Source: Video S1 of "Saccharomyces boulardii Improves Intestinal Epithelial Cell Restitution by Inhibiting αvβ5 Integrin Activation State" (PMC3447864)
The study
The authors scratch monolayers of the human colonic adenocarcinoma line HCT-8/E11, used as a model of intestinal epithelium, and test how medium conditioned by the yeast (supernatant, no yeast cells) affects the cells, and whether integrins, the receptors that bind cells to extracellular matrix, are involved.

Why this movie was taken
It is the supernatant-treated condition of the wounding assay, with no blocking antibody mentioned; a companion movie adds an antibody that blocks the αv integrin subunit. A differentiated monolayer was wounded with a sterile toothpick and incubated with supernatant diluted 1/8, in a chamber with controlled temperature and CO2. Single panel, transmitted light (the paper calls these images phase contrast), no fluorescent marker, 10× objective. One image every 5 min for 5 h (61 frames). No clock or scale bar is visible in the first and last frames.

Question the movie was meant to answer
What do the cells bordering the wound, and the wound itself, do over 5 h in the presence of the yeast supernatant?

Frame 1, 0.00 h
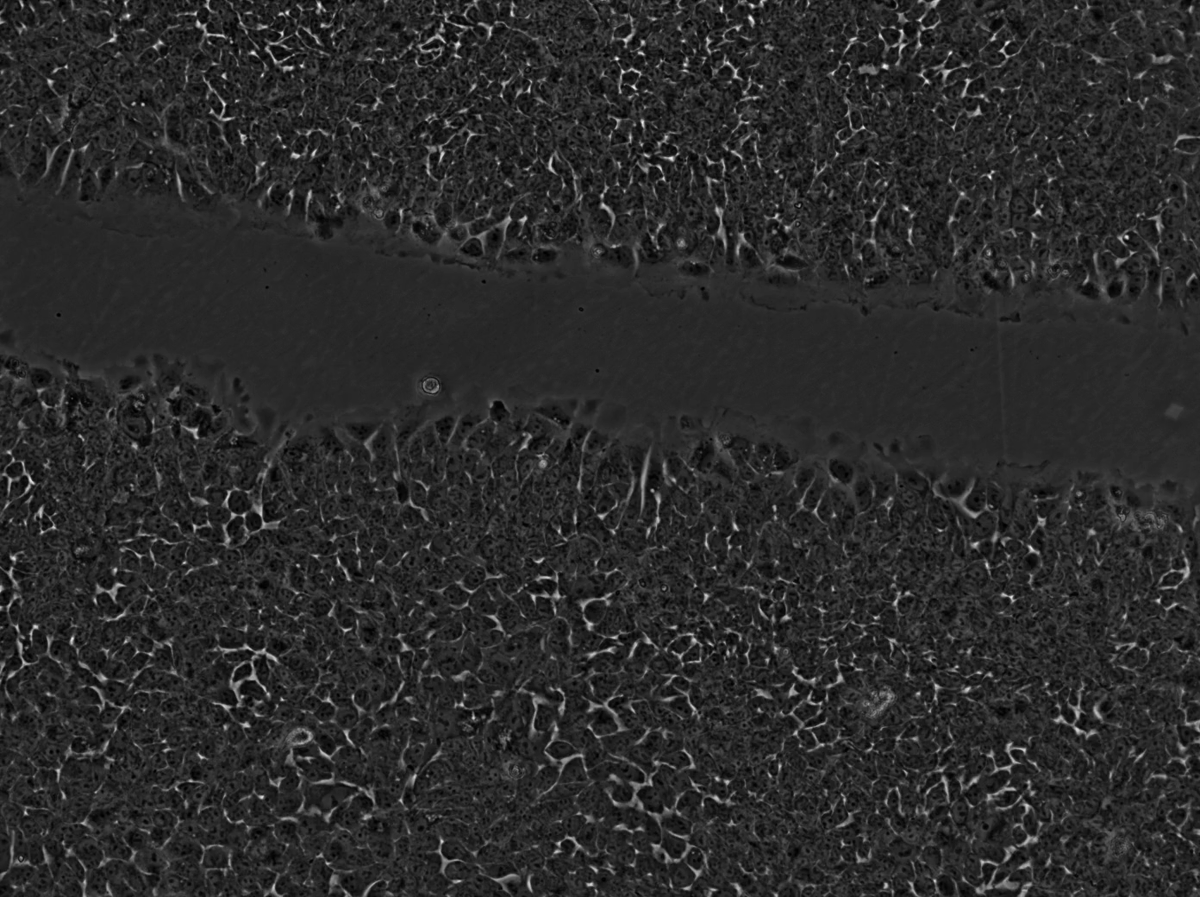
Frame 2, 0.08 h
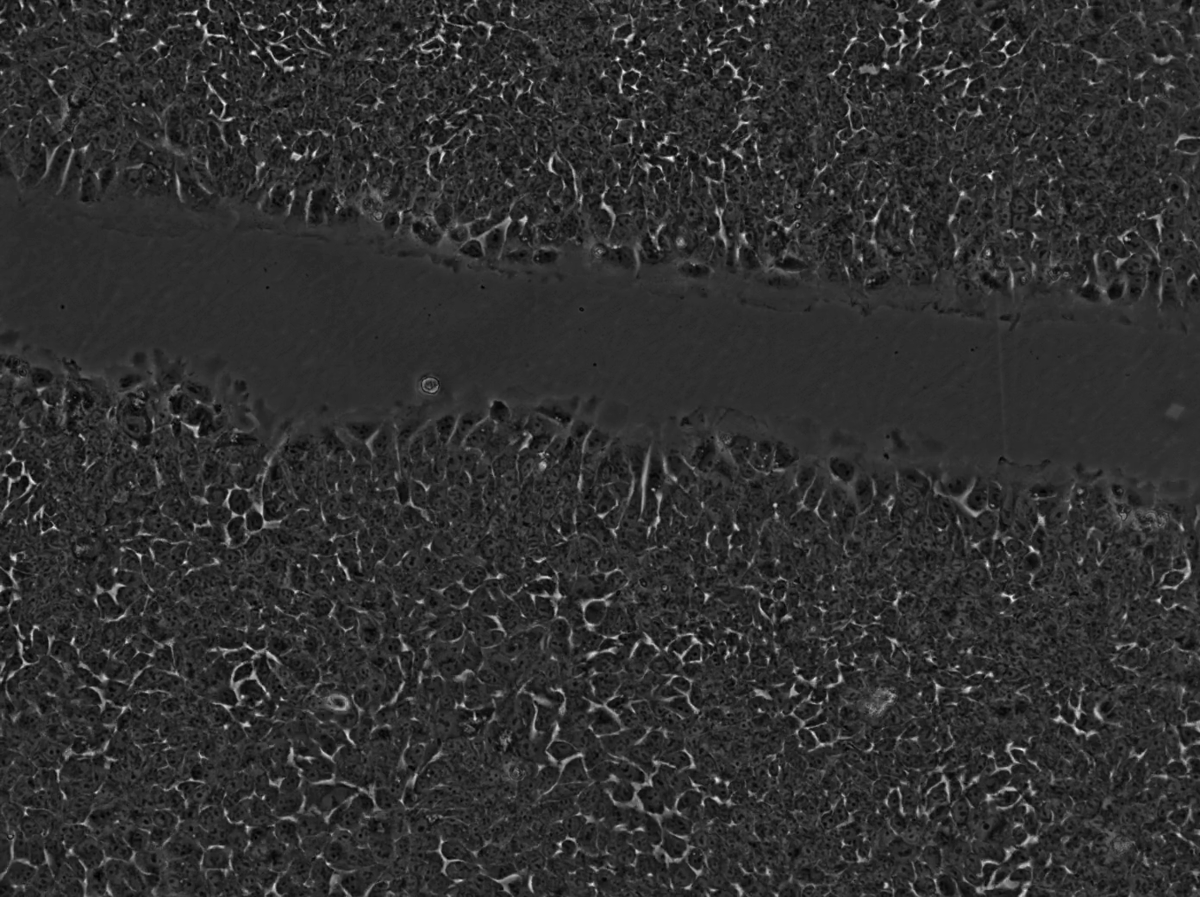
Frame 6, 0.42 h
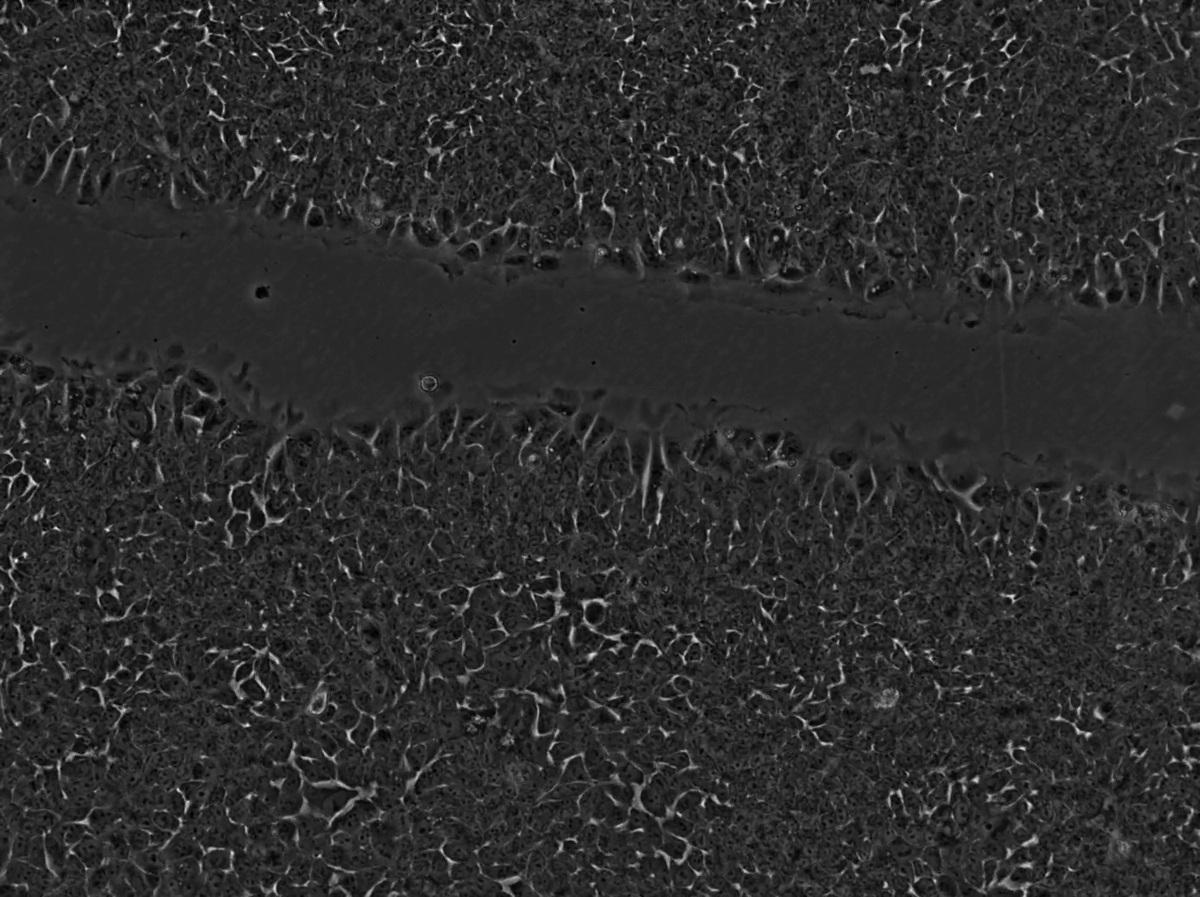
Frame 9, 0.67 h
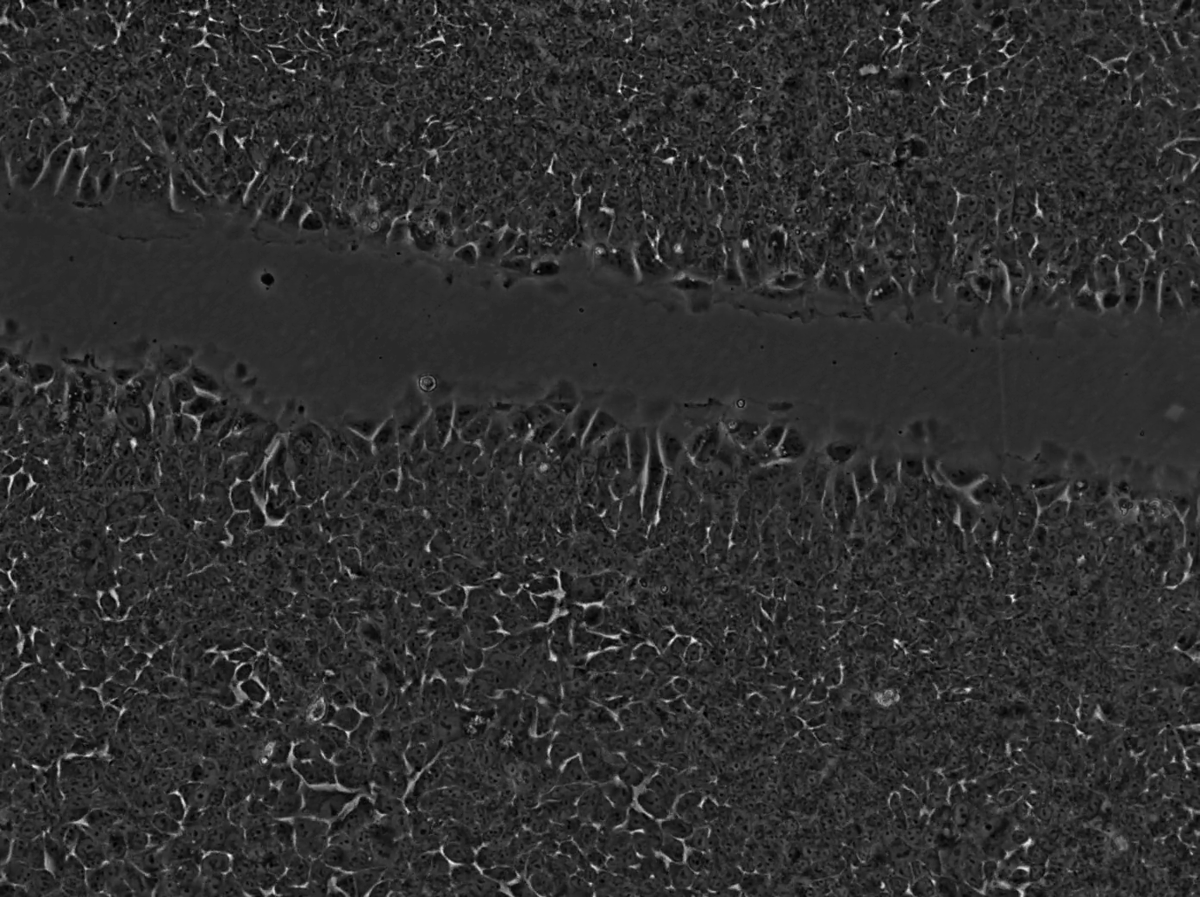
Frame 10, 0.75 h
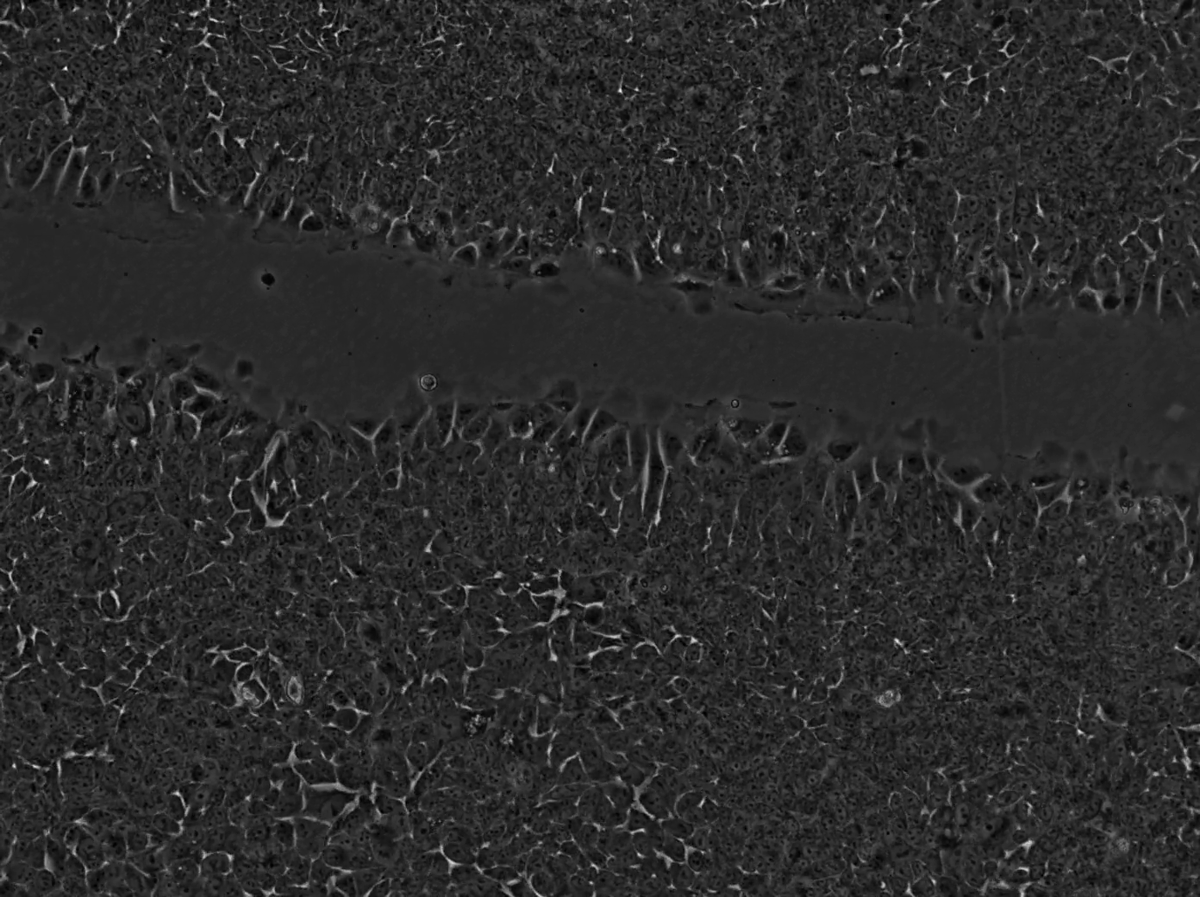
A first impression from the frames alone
Bright boundaries between cells thin across the sheet, then return with a more complete polygonal outline. The frames show the bright boundaries thinning on both sides of the wound to about half their area by about 1.25 h, brightening again from about 2 h, and ending as a clear polygonal mesh over large patches. Cells too deep to show any migration take part, so restitution alone does not explain it. Inference: the epithelium flattens or closes its lateral spaces, then thickens, contracts or reopens them. Cell volume change, fluid transport into the spaces between cells, a relaxation and recovery of actomyosin tension, or a response to the medium change could each do this. The patchy recovery and the steady contrast of specks in the gap argue against focus drift alone. My summary notes the same course in the αv-blocked companion field, so αv is probably not needed and handling is a serious candidate cause.

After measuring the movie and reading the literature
Gaps between cells narrow, then widen again
In both of two wounded gut-cell sheets, bright lines between cells behind the wound margin faded to about half to two-thirds of their area over one to two hours and then came back; the movies cannot show whether the wound, the yeast medium or handling caused it.

No control here separates wound, yeast medium and handling, and no z-stack shows cell height. What follows is therefore a shape change with an untested cause.

The change itself is real. In the supernatant movie 38 of 48 interior tiles lose bright-boundary area and all 48 later gain it; in the αv-blocked movie 47 of 48 and 48 of 48 do so. Average area falls to 0.64 and 0.54 of its early value, at about 1.25 h and 1.6-1.9 h. The direction survives five thresholds, though the size does not. Close up, clefts between cells fade while nuclei and nucleoli remain visible, and others open later.

Focus explains little of the dip. Nucleolus-like spots at the minimum match those of frame 2, and simulated blur that removes enough outline would weaken them. Some measurements lean the other way: frame 1 is sharper than frame 2, and specks on bare plastic in the companion movie lose about 10% contrast during the dip. A minor optical contribution is likely. The late overshoot is less secure. Spot contrast rises 13-20%; such a gain alone would raise outline area by about 16-22%, against 59% observed in the main movie and 27% in the companion. The outlines become longer but rarely close.

Cells within 12-40 pixels of the moving edge do not dip. Farther back the dip is deep and nearly simultaneous, with a slight delay close to the edge. The gap narrows through both phases, and in-plane strain is small and does not reverse; the tracking recovers a synthetic 2% strain.

Inference: cells behind the margin spread or swell against one another after handling, then retract. Medium change is plausible because the supernatant was prepared without serum. A wound signal remains a serious rival given the different margin. αv is probably unnecessary, on the evidence of one blocked field.

The paper measures closure, and its stills show 0 and 5 h only. Its 5-h control has outlined interiors, while neither supernatant still does clearly; the late mesh is therefore not a reliable mark of the yeast medium, or even of the treatment's replicates. Fig. 9 plots closure only.

Closest known is junction loosening many rows behind mouse skin wounds, from 12 h. Left as new is the early narrowing and return within 5 h, in two fields. Deciding test: unwounded sheets given the same medium change, with z-stacks and a volume dye.

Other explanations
1. Wound-triggered spreading or relaxation, then junction loosening. For: no dip at the margin, deeper dip behind it, small delay between 40 and 130 px. Against: no delay beyond about 80-130 px; 5-min sampling cannot exclude a fast signal. 0.22 for the dip.
2. Yeast supernatant acting on junctions or volume. For: present in both movies. Against for the late mesh: among the Fig. 1A 5-h stills the control shows bright interior outlines (1 of 1), while neither supernatant still shows a comparable mesh (0 of 2). These stills say nothing about the dip. 0.13.
3. Focus, lamp or encoding. For: frame 1-2 sharpness jump, small specks and texture changes, late 13-20% contrast gain. Against: size of the dip, persistence of nucleolus spots, no matching dip at the margin. 0.07 as main cause; very likely a minor contributor, and the gain may explain most of the S2 overshoot.
4. αv-dependent restitution: the course repeats with αv blocked, in one field that also had an extra hour of pretreatment. 0.04.
5. In-plane stretch then recompression: tracked strain is small and does not reverse (main top 1.3% at frame 16, 5.1% at frame 61); the method recovers a synthetic 2% strain as 1.95-1.98%. 0.04.

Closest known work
PMC4660216 (opened by keyword), nearest: in healing mouse skin, cells up to about 70 rows behind the edge lose adherens and tight junctions and intercellular space rises to 16.7% at 3 days. Same: loosening many rows back. Differs: from 12 h, in vivo, no early narrowing.
PMC3069100 (opened by keyword), same assay and line with an untreated movie: passages report migration (80 vs 40 µm/h) and area; interior boundaries not mentioned in what I read. Its movies were not available here.
PMC6131553 (opened by keyword): serum starvation and restimulation alone set a keratinocyte sheet moving. Differs: 8-16 h, motion.
Left as new: only the early narrowing followed by return within 5 h, in two fields. PMC8548211 and PMC3435317 seen as search abstracts only.

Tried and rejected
Pure blur or gain loss for the dip. Pure contrast gain for the main overshoot (x1.22 against 1.59); not rejected for most of S2. Strong spreading wave: not seen, though a slight near-edge delay exists (a check corrects my fixed-row bands in a check, whose margin rows contained bare gap early on). Reversing strain. Shared illumination: residual correlations -0.20 to 0.20, uninformative. Closed polygons: not supported. Gap-width measure fails after about 3.4 h in the main movie, when the gap splits.

